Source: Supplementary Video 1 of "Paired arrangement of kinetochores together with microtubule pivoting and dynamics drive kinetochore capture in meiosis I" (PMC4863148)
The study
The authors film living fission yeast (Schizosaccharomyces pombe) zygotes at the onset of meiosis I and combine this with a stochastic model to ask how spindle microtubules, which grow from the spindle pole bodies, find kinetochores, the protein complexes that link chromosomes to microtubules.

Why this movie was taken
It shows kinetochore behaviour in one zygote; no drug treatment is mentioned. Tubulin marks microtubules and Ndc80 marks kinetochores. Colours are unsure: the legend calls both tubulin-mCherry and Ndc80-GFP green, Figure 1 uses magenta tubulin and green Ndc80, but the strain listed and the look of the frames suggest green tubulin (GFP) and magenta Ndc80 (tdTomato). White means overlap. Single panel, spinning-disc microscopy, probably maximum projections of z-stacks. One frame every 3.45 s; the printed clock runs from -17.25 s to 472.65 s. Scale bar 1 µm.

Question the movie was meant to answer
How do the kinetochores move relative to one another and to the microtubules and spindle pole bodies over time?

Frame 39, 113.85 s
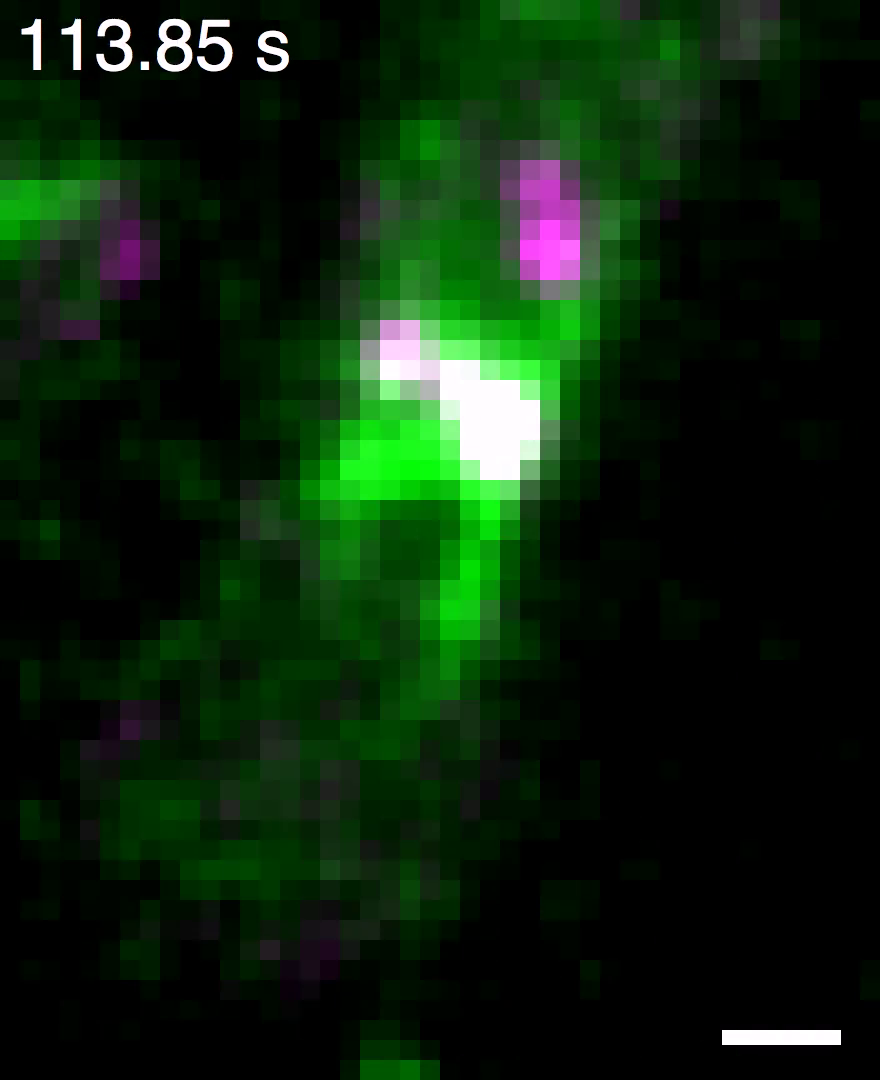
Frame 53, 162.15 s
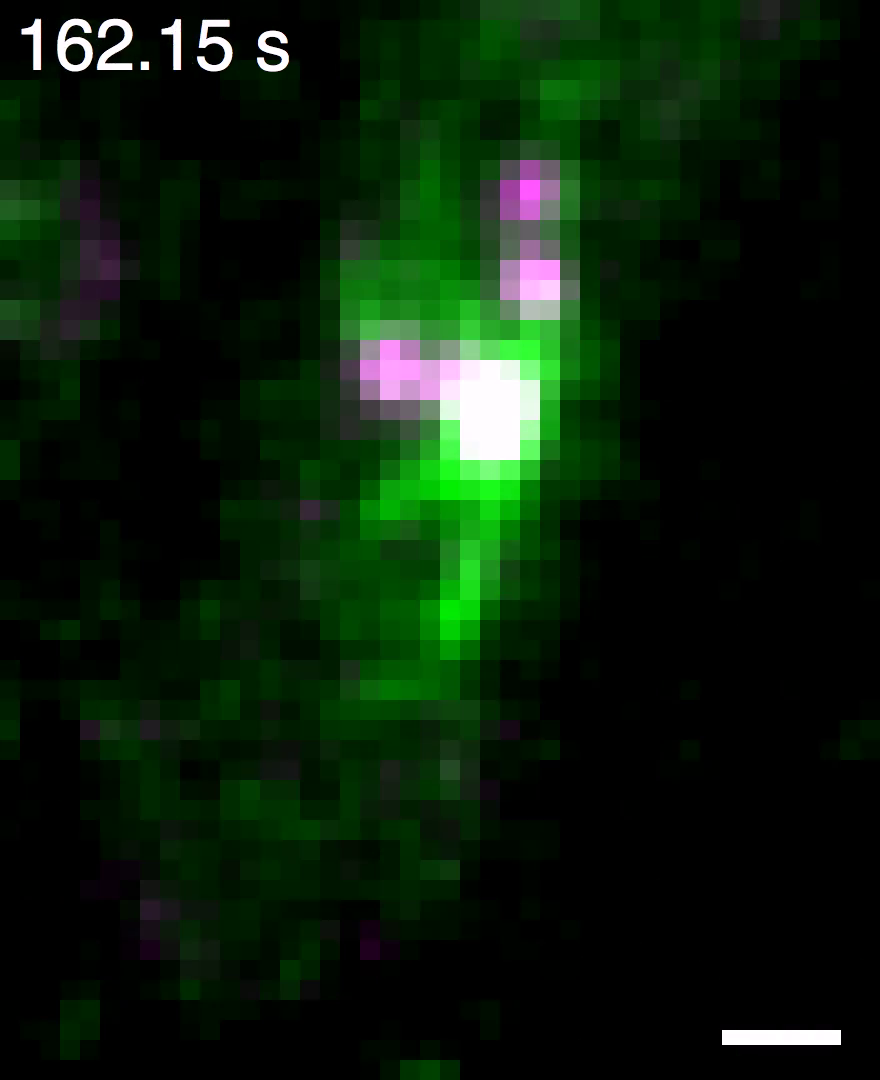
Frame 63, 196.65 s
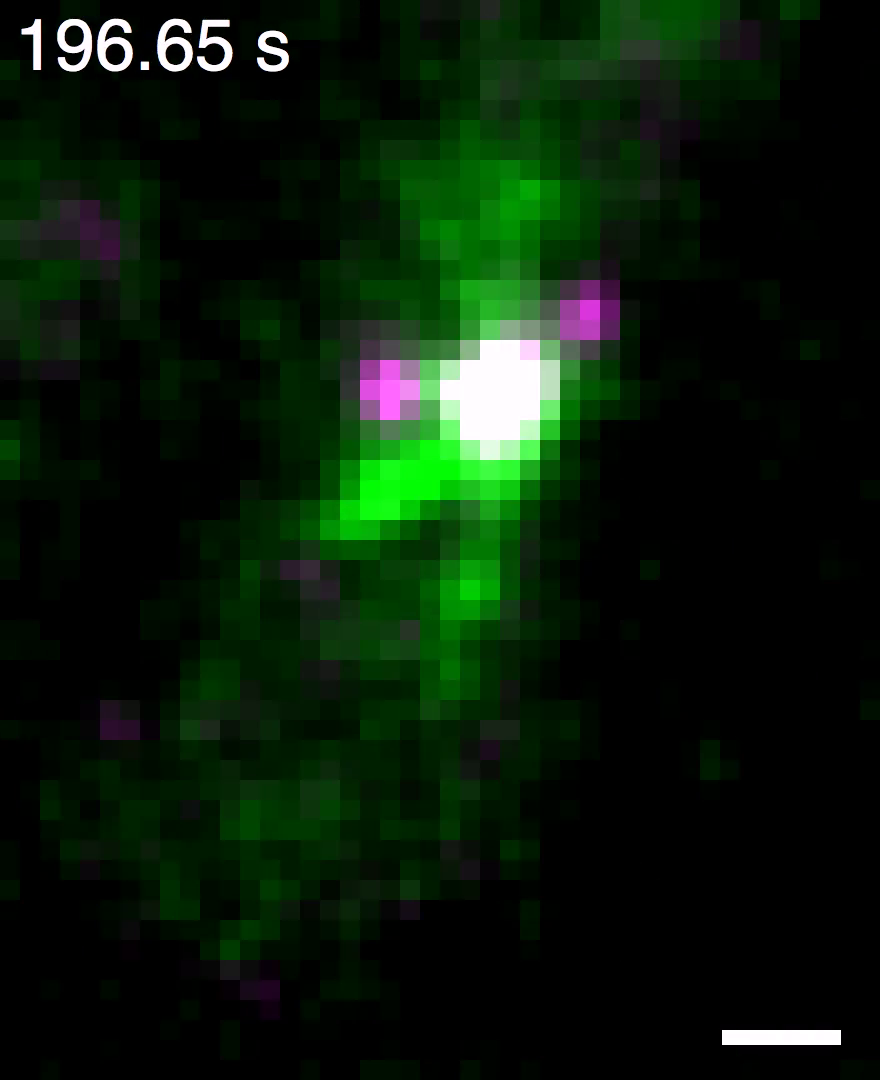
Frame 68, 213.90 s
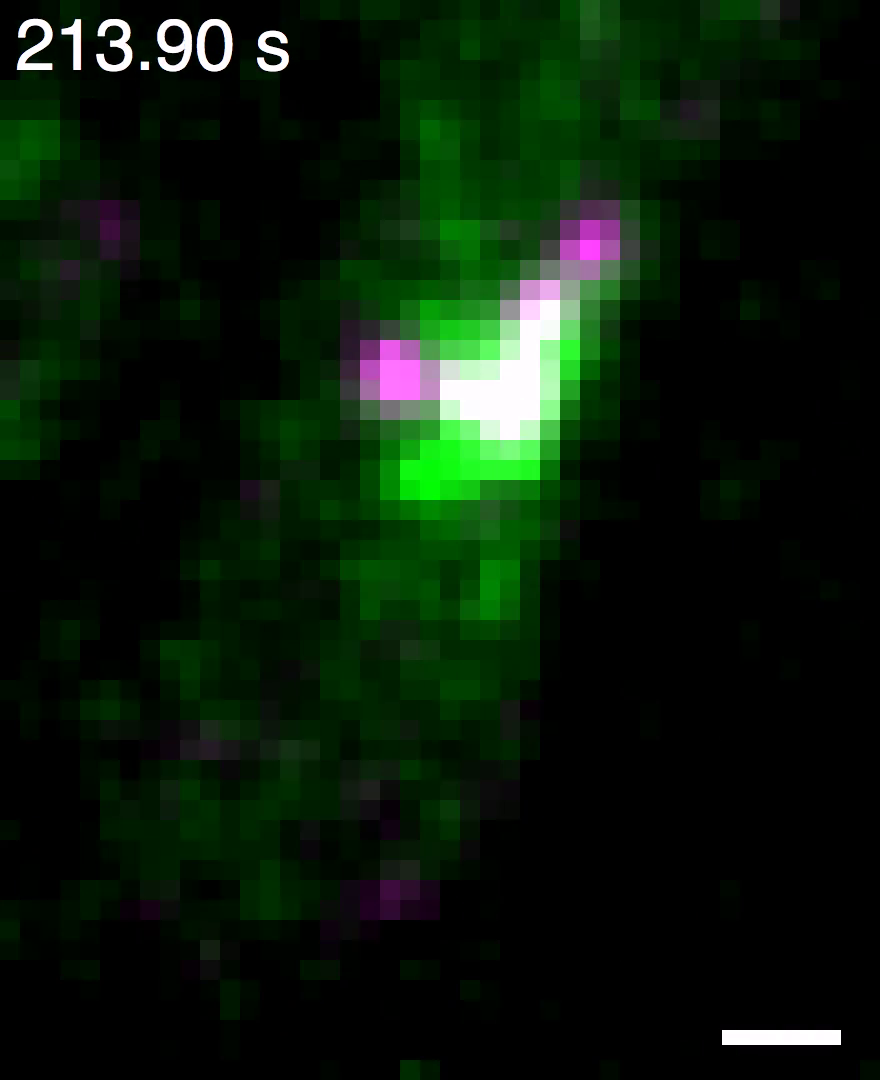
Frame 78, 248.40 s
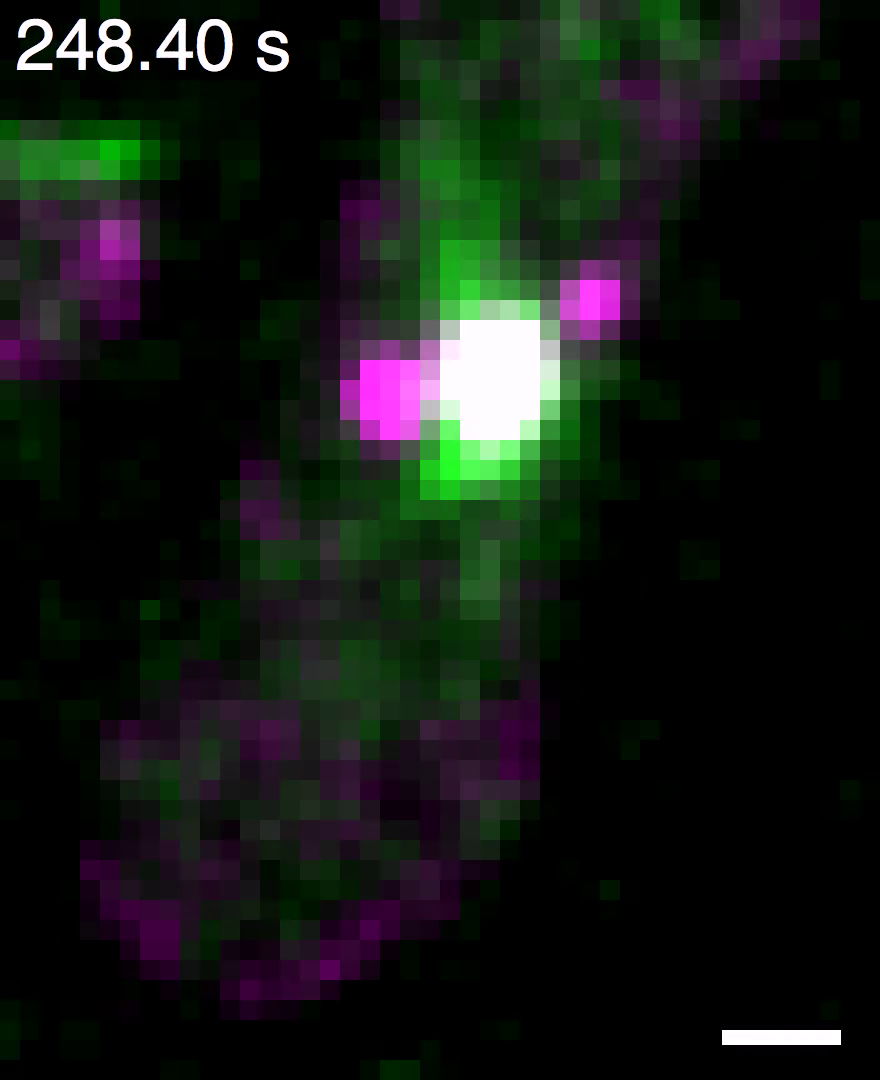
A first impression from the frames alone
A kinetochore sits within about 1 µm of the array for over five minutes without lasting capture. Frames: from about 114 s the outer Ndc80 spot stays mostly 0.6-1.0 µm from the array. Tubulin arms regrow beside it, and one touches it at about 286-293 s without lasting poleward movement. Meanwhile the pair that started farther away is drawn in completely by about 272 s. Established: search-and-capture models usually make nearer targets quicker to find. Inference: capture here may be limited by accessibility, attachment competence or a tether (chromatin, or anchorage to the nuclear envelope) rather than by distance. Depth is hidden in projection, so it may be farther away than it looks.

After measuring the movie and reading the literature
A chromosome's second attachment point waits near spindle
In one of three chromosome pairs in a yeast cell, the second attachment point stayed about 0.8 µm from the forming spindle for over five minutes after its partner was pulled in, a delay that chance searching alone could produce.

At the onset of meiosis I in fission yeast, microtubules from the spindle poles collect three pairs of kinetochores. In one of three pairs in this one zygote, one member enters the array at about 97-117 s and its partner stays out until about 435-445 s. From 114 to 441 s the partner lay a median 0.84 µm from the centre of the array and 0.47 µm from its bright edge. The observation is real, in projection.

Tests that did not favour my reading come first. If a homolog link to the captured partner holds this kinetochore near, it should move with the array; it did not in frames 39-78 and did so only marginally later. Green signal at the spot exceeds its mirror point in 79 of 86 frames, which could mean attachment, although that control is weak and a fairer ring control is mixed. The listed strains also carry GFP on poles and envelope. Depth, attachment state and chiasma dependence cannot be tested here.

Still, nothing requires a special mechanism. The source paper says the second kinetochore of a pair remains behind and moves randomly until captured. Fig 1F shows others lingering, and Fig 1G has one outlier near 5.4 min, close to the 320-345 s here; whether it is this kinetochore is inference. In my simplified version of the paper's model, a single kinetochore near 0.85 µm is still free at 5.4 min in 15% of runs with six microtubules and 38% with three, and Fig 2C shows microtubules declining late. Against this, a one-rate wait with the published in-pair median gives only 1.6%, so the case is in the tail of this paper's own data. Depth is hidden by a z blur of about 0.8 µm.

One movement goes beyond the published account. At 252-273 s the spot moves about 0.4 µm inward and back while the array edge stays put, the largest of 88 such scores; an arm touches it at 283-293 s. This might be a failed retrieval, but it is one event beside a saturated array. Attachment without collection is known in dis1 mutants, and attachment elimination at metaphase I.

Supplementary Video 2, the only other testable movie, shows a shorter lingering kinetochore that merges and reappears.

Verdict: observation confirmed; trailing behaviour already in the source paper; chance waiting is the simplest account; tether and attachment competence are untested. Low novelty.

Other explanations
1. Depth (about 40% as a contributor, compatible with the best reading). For: maximum projections, 0.5 µm steps, z blur about 0.8 µm, z not measured. Against: untestable here.
2. Failed or unstable attachment (about 15%). For: the 252-273 s excursion is the largest of 88, and an arm touches the spot at 283-293 s. Against: 1 clear excursion, beside a saturated core; the later shift is within noise.
3. Already attached and held off the pole (about 20%, raised). For: green at the spot exceeds its mirror point in 79 of 86 frames, though the mirror side lies near the cell edge and is a weak control. Against: by the fairer ring control it is near the middle for much of 321-345 s and 393-435 s. Green may not be only tubulin.
4. Envelope anchor (about 5%). For: very still in the lab frame in frames 54-78 (SD 0.07 and 0.04 µm) and not coupled to the core then. Against: lab-frame MSD rises to 0.124 µm² at 69 s in frames 84-127.
5. Saturation or display artefact (under 5%): spot separate under both scalings.

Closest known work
PMC4863148 (source, opened) is nearest: trailing second kinetochore, in-pair delays, an outlier of matching size. Left as new: only the contacts and the single in-and-out movement before final capture.
PMC9701203 (opened, passages): in dis1-deleted meiocytes kinetochores are attached by radial microtubules but often uncollected; wild-type ones, once retrieved, mostly stay. Same: attachment without retrieval. Differs: mutant.
PMC8061696 (opened, passages): chiasmata, Dam1 and Aurora B in attachment elimination and centromere oscillation. Differs: metaphase I, spindle assembled.
PMC7295595 (opened, passages): meiotic kinetochores less accessible; no late-partner analysis in what I read.
PMC5461016 (abstract only): budding yeast non-captured kinetochore half-life of tens of seconds.

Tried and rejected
Duplicate frames: none. Saturation: censored fit plus a separate edge measure, agreeing on the excursion. Excursion null: 1 of 88 stands out; the 373-376 s shift rejected. Coupling to the array: null early, marginal late. Mirror control: 79 of 86 frames favour green at the spot, against a wholly free kinetochore, but the control is weak. Fixed anchoring: early stillness did not persist. Near means quick: nearer is quicker in simulation, yet long waits remain common. Brightness not used to count kinetochores because display scaling changes.

